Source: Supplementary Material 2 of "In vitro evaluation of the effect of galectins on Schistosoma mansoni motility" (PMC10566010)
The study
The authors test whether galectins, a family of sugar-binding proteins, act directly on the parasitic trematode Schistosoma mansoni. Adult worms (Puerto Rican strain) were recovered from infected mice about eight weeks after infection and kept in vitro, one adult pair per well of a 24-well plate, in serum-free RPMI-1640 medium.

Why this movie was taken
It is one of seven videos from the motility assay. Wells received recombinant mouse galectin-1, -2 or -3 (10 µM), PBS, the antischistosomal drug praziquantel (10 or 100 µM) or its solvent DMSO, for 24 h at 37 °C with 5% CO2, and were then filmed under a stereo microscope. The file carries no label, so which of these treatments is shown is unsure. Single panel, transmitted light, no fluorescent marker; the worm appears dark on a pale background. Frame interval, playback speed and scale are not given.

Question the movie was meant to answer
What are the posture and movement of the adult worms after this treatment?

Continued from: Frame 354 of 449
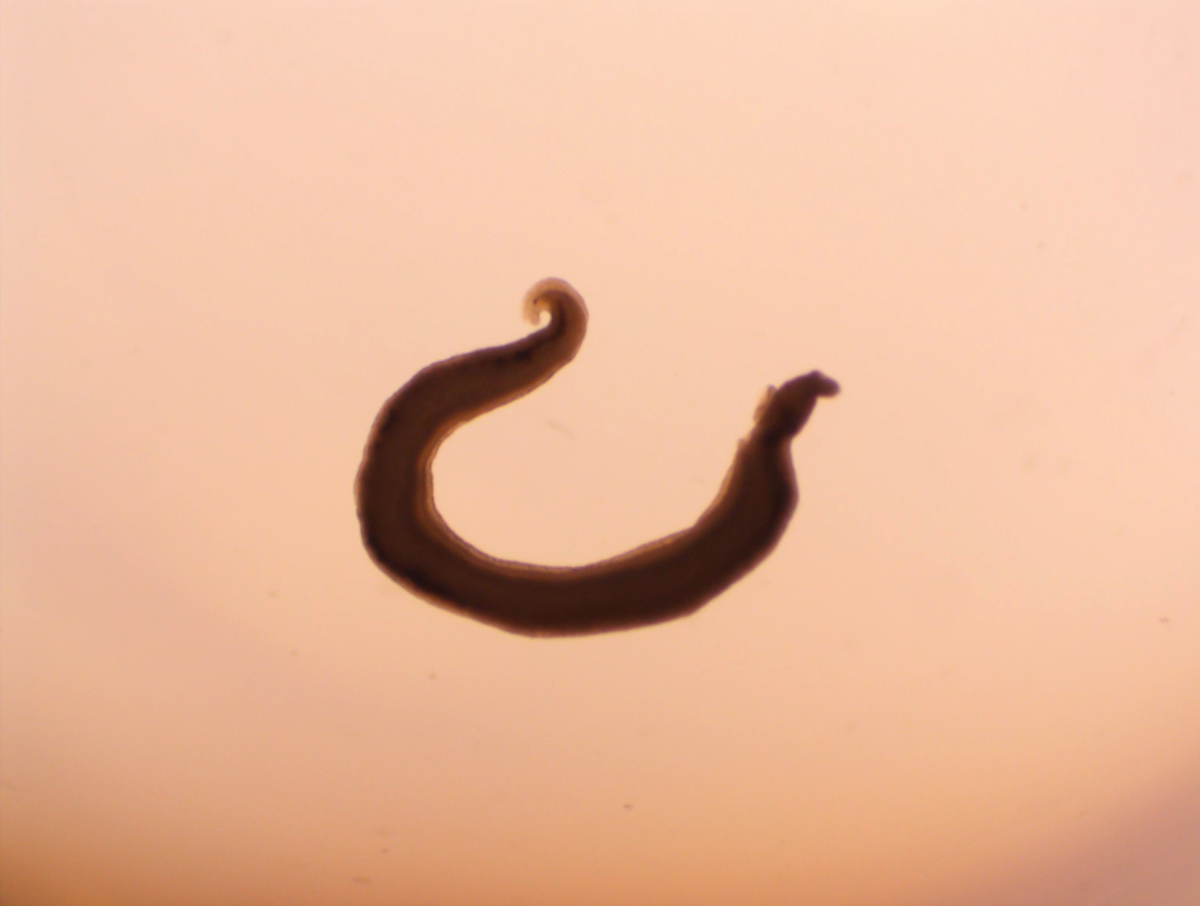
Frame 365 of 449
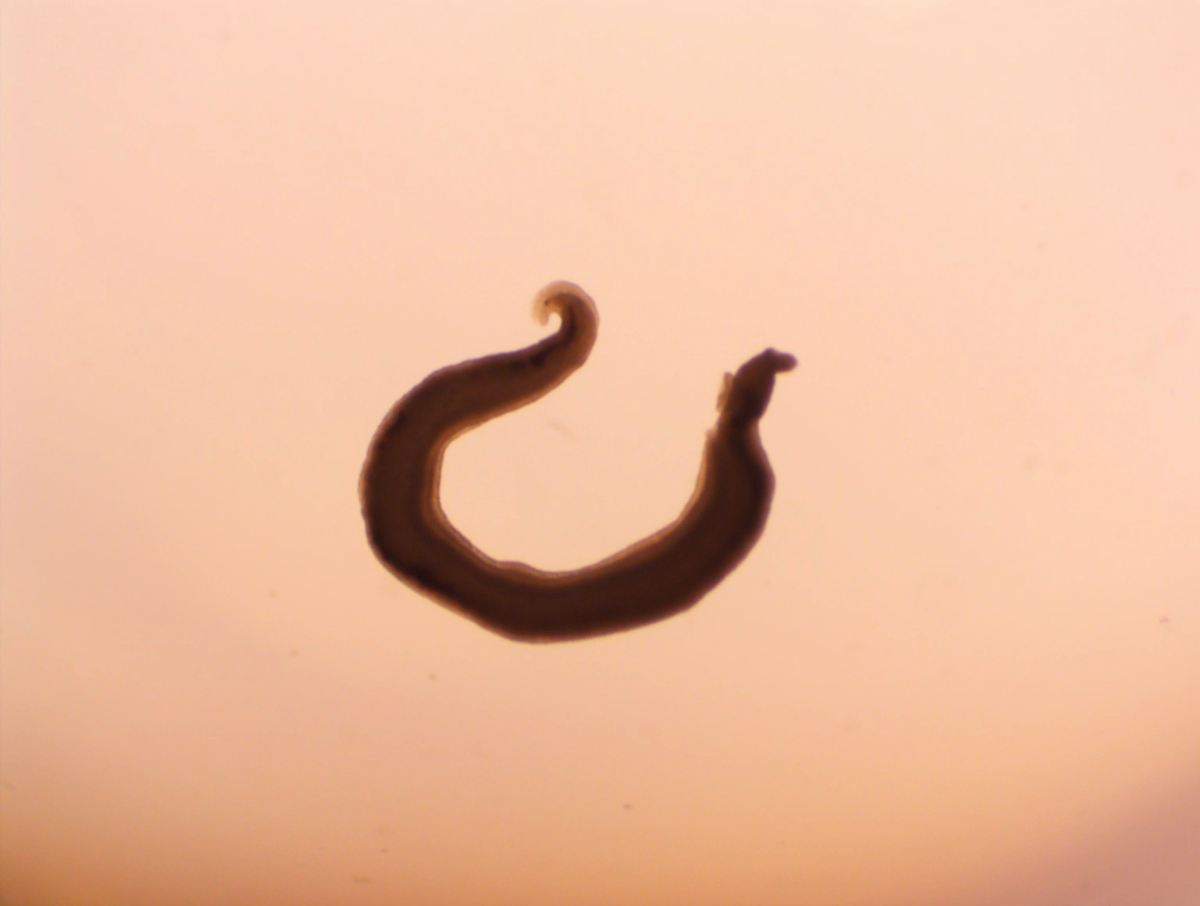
The worm slows briefly, then closes its C faster than before, and the bending now extends back from the anterior trunk to where the front trunk joins the rear bend. The forebody, with its probable ventral sucker, drops to roughly two-thirds of its pace and then more than doubles it as it swings toward the tail. The stretch of trunk behind it, nearly still before, now tilts inward too. Ventral longitudinal fibres at this junction are probably shortening and adding to the pull farther forward.

At the same place, a small pucker rises on the inner edge and grows as the bend tightens. The canal's folded edge is probably buckling as the ventral side is compressed. The pucker lies about halfway along the body, where the front corner stood during the long opening, so this may be a preferred bending or folding site; a local contraction could look similar.

The forebody keeps its dorsally bent tip and mostly rides along. The tail drifts inward late, hook still curled, so both ends approach. The trunk shows no general thickening, and the treatment remains unresolved.

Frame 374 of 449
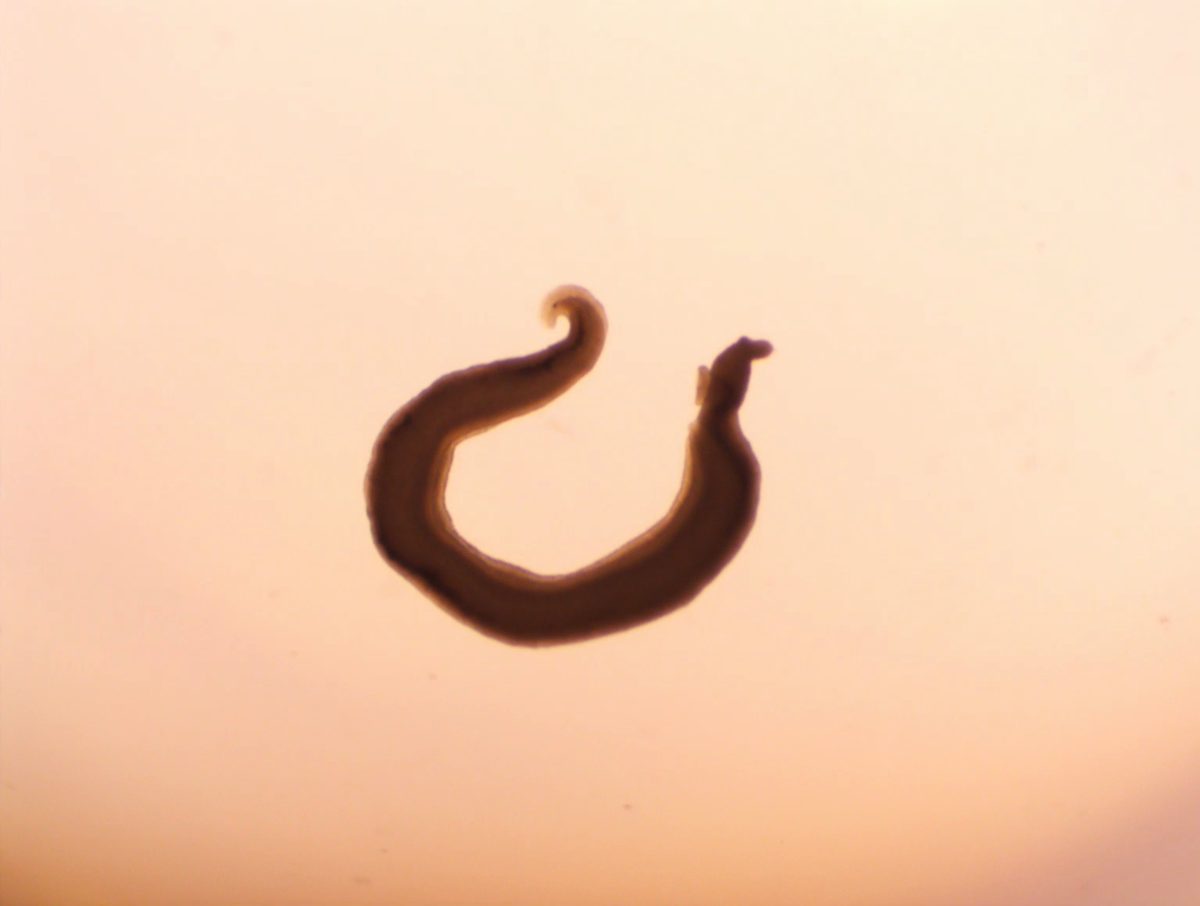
The worm keeps closing its C, at a slightly lower pace, so ventral muscle shortening continues without reaching a limit. Most of the new bending now lies where the front trunk joins the rear bend, which swings the front trunk and the forebody, with its probable ventral sucker, toward the tail. The dorsal shoulder behind the forebody becomes slightly rounder, which fits ventral longitudinal fibres still shortening there too. The tail drifts inward by less, with its hook still curled, and the rear bend shifts slightly along the dish. That is what an unanchored body would do as its two ends are drawn together.

The pucker on the canal's inner edge flattens over this interval, while the corner beside it becomes more angular. I had read the pucker as the edge buckling under compression, but it should then have grown as the bend tightened. A local contraction that is relaxing, or a fold that slips or rolls flat, now seems equally possible.

The trunk shows no general shortening, and the treatment remains unresolved.

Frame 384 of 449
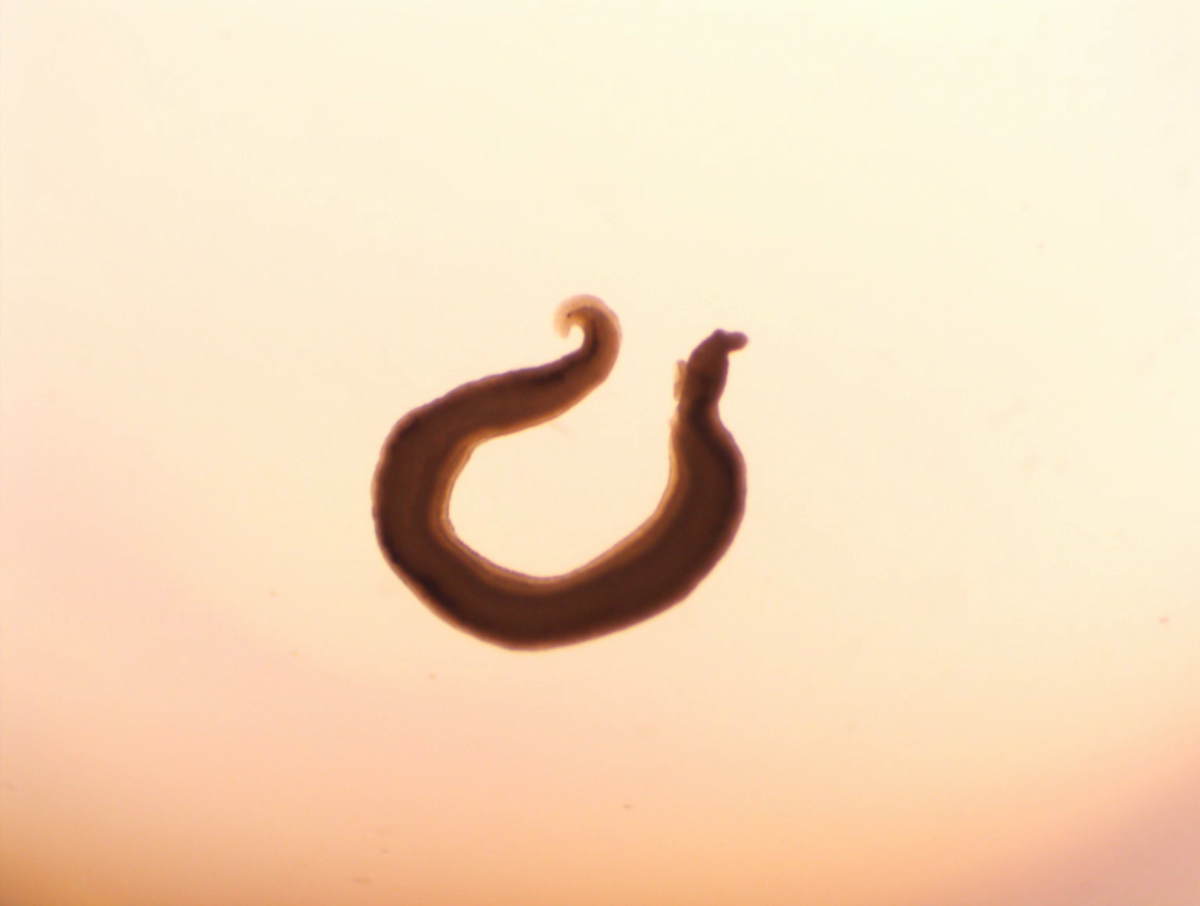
The worm continues to close its C, but the closing is losing pace. The forebody, with its probable ventral sucker, and the tail first approach each other quickly, then creep together at roughly half that speed without reversing, leaving a noticeably narrower gap. Ventral longitudinal shortening is probably nearing a balance with elastic resistance and dorsal tone, although falling drive to the muscle would look the same.

The rear bend takes part again: its outer edge moves inward with the tail section. On the inner edge, the corner nearer the tail softens while the deepest part of the bend becomes tighter, so ventral tone is probably strongest there, unless the canal's fold has only shifted. The anterior trunk keeps its width and tilts inward with the forebody, whose tip stays bent dorsally, and the tail hook stays curled.

Both ends slowing together could reflect shared control or simply one linked, unanchored body. The treatment remains unresolved.

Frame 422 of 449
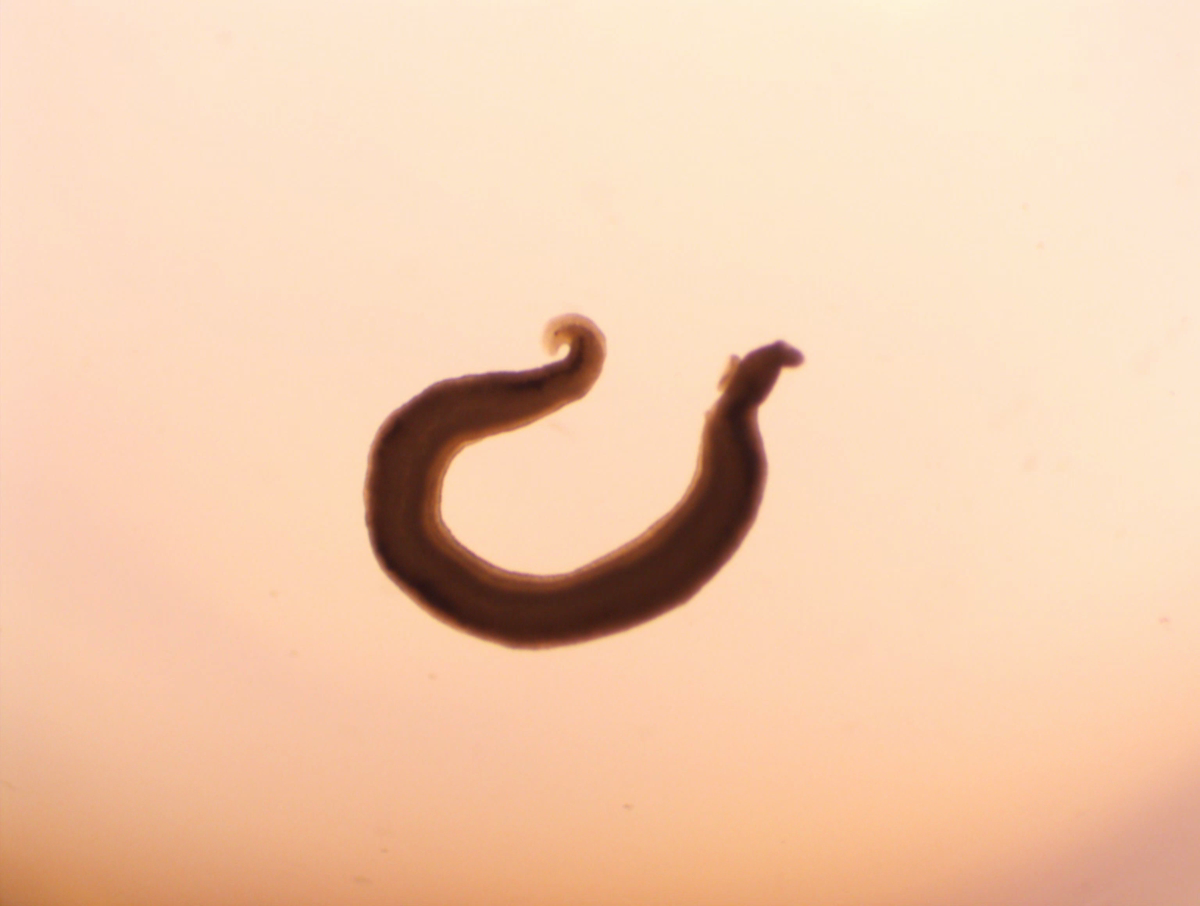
The worm stops closing its C and then opens it again, a fourth reversal, but its two ends do not switch together. While the forebody, with its probable ventral sucker, almost halts, the tail section keeps folding inward at the rear bend. The tail then nearly settles and drifts slightly backward, while the forebody swings outward with increasing speed.

Behind the forebody, the dorsal shoulder flattens and the anterior trunk straightens, so ventral longitudinal tone there is probably falling. The forebody tilts dorsally more than the trunk behind it, which favours some dorsal shortening at the neck, although recoil or a slight roll could contribute.

The ends' different timing weakens the idea that their shared slowing reflected one common command, and supports regional control. Meanwhile the inner edge of the rear bend rounds into a smoother arc, as its sharp corner spreads out. The repeated cycle argues further against fixed paralysis, but does not identify the treatment.

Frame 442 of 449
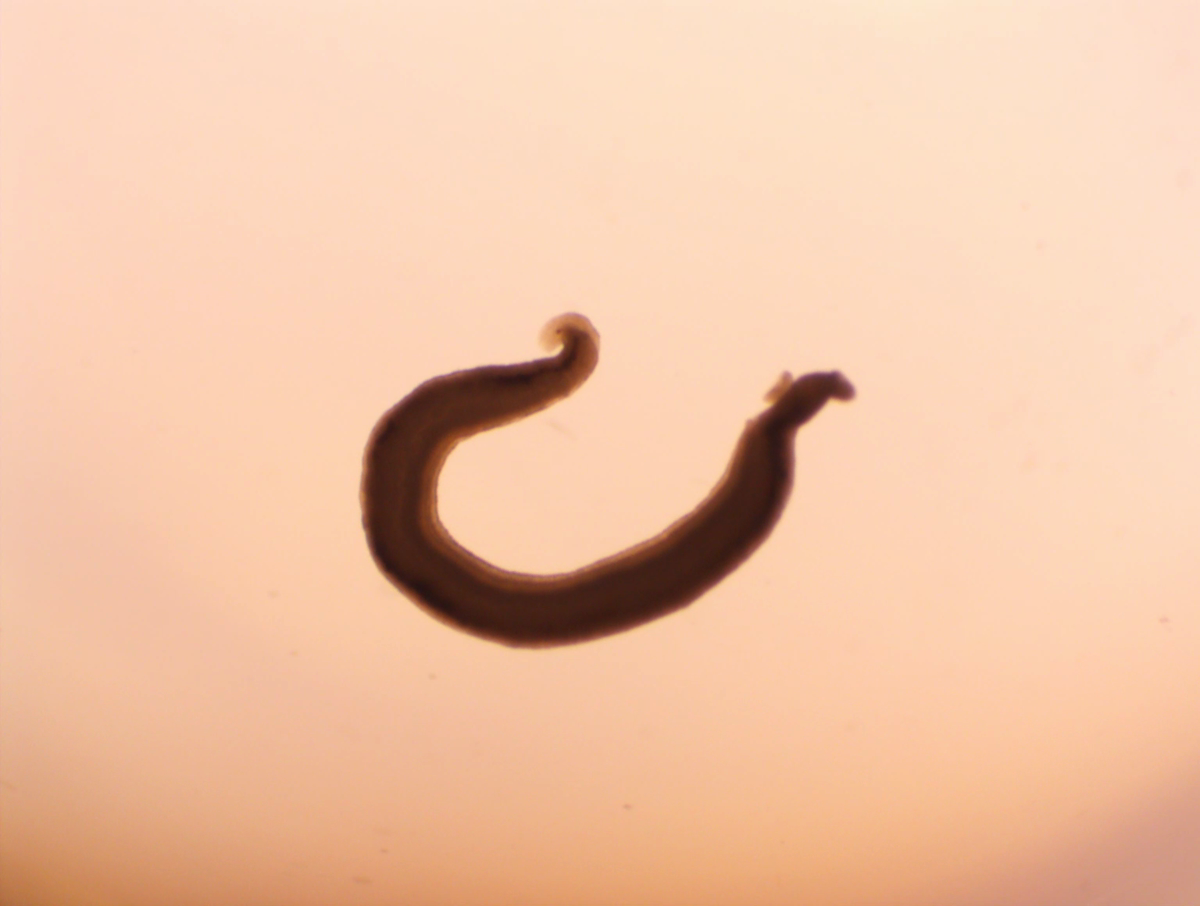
The worm carries on the opening it had just begun, but mainly at the front, and the movement gradually loses speed. The forebody, with its probable ventral sucker, swings away from the tail quickly at first, then at about two-thirds of that rate, without stopping. The anterior trunk straightens behind it, so ventral longitudinal tone there is probably still falling toward a balance with passive stiffness. Recoil against the medium would run down in the same way.

The neck may do more than follow: the forebody appears to tilt dorsally further than the trunk, and the dorsal notch between them looks sharper. Simple release of the trunk would not add this bend, so dorsal fibres at the neck may be shortening. The difference is small, though, and a slight roll or tilt could produce it, since the forebody's outline softens a little.

The tail section and rear bend drift only slightly outward, with the hook still curled. This front-led opening resembles an earlier one and again supports regional control. The treatment remains unresolved.

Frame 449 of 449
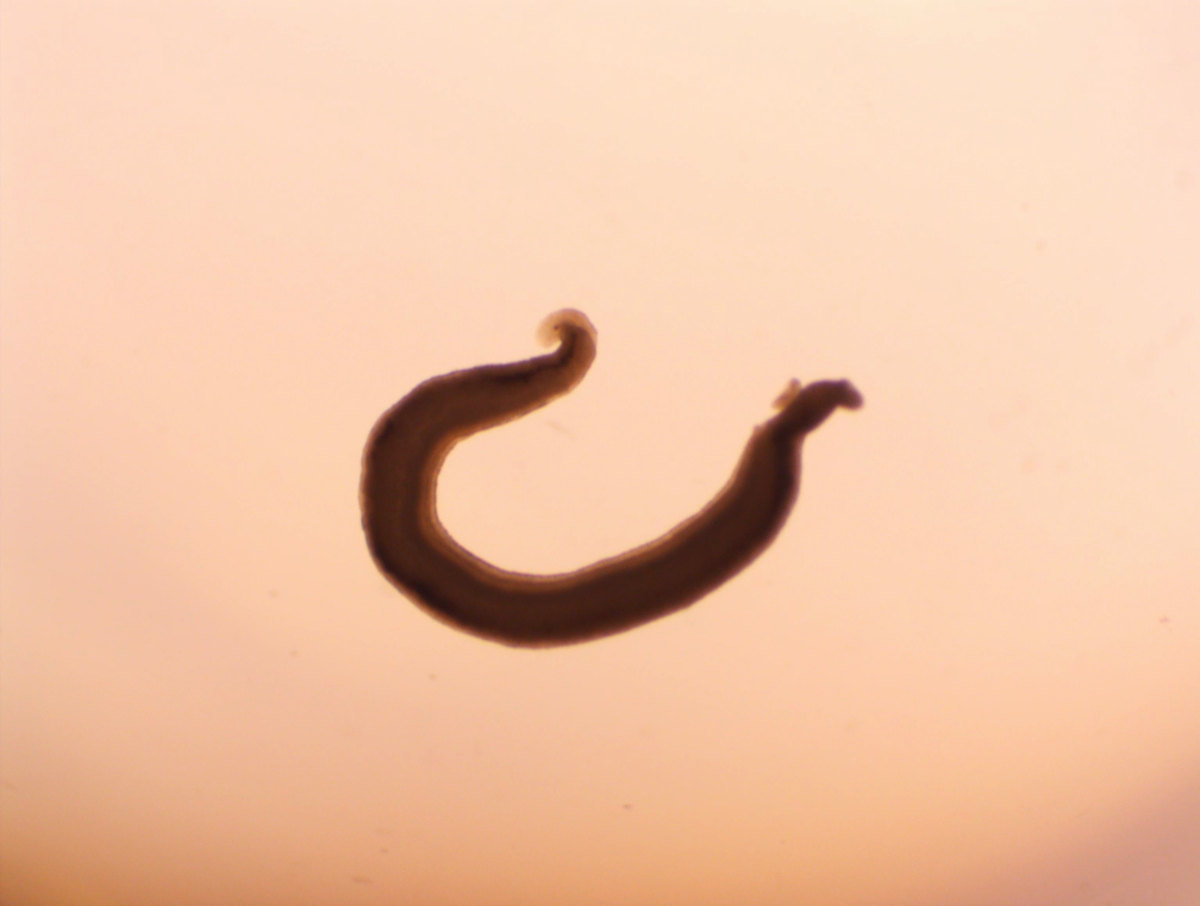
The worm is still opening its C when the recording ends, but it keeps losing speed, so ventral tone and dorsal pull are probably nearing a balance. The anterior trunk tilts slightly farther outward, and the tail section drifts a little the other way with its hook still curled.

The forebody, with its probable ventral sucker, now swings with the trunk, and the notch at the neck barely changes, so whatever bends the neck dorsally is holding steady. Over so short a movement, elastic recoil would look the same.

Over the whole movie, this worm reversed its bending repeatedly and varied which regions moved, so its muscles are not fully or rigidly paralysed. Yet it stayed in a C, with slow bends and no visible gripping or crawling. Without a matched control, that cannot be assigned to galectin, drug, solvent or culture.

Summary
An adult *Schistosoma mansoni*, almost certainly a male, bends by setting longitudinal muscle tone on one side of its body against the other. Its fluid-rich body probably spreads each local pull, so a short active region can swing both ends when no sucker is anchored. Times are frame numbers because the frame interval is unknown. The worm opened its ventrally closed C from frame 1 to about 70, with the front half leading. It then paused and closed to about 190, first around the rear bend and later in the front trunk. It opened to its widest near 272 and was closing again by 312. That closing ran from tail to front and ended near 399. It then opened again, mainly at the front, and was still opening, ever more slowly, at 449. These four reversals probably reflect regional changes in ventral and dorsal tone, with elastic recoil contributing. The forebody also tilted out of the focal plane during the wide opening and back by about 354, so the bending was not confined to the plane of the dish. Whether nerves drove any of this cannot be seen.

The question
The movie answers the posture and movement question clearly for this one worm, but only partly for the treatment. The worm kept a C with a curled tail hook and a dorsally bent forebody tip (frames 1, 189, 251, 365, 449). It bent smoothly, reversibly and without travelling. The distance between tail hook and ventral sucker ranged from about an eighth of the body length (frame 399) to about half (frame 272), and neither sucker visibly gripped. The body's midline length stayed within about 2%. This argues against complete or fixed spastic paralysis, such as praziquantel causes in other work (PMC6901322), but does not exclude any treatment. Five of the other six videos, equally unlabelled here, also show one worm changing its bend, and this worm moved about as much as the most active of them. If the seven videos stand for the seven treatments, at least one of those six moving worms was in praziquantel. Without labels or a time scale, normal and impaired motility cannot be separated.

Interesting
The tail hook stayed curled, apparently dorsally, through every cycle (frames 1, 251, 449). None of the five other worms shows so tight a hook, so it is probably not a standard posture in this assay. It could mean persistent local dorsal tone, or a built-in or twisted shape in this individual. I am sure of the persistence but not of the cause. Relaxing the muscle with magnesium or an anaesthetic and filming from two angles would test this.

The two ends often moved out of step. In both closings the tail section settled before the front finished (about 160 and 325), while the front led the openings (about 19, 205 and 422). This could mean separate regional motor control, or passive coupling in an unanchored body. I am moderately sure of the timing. Tracking midline curvature in many worms, with and without neuromuscular blockers, would test it.

No female is visible, although worms were plated as pairs. She could be hidden in the canal or have separated from the male. Only a single worm can be distinguished in the five other videos too, so her absence is not special to this one. Checking the whole well, rotating the male and scoring pairing against controls would show whether treatment affects pairing.

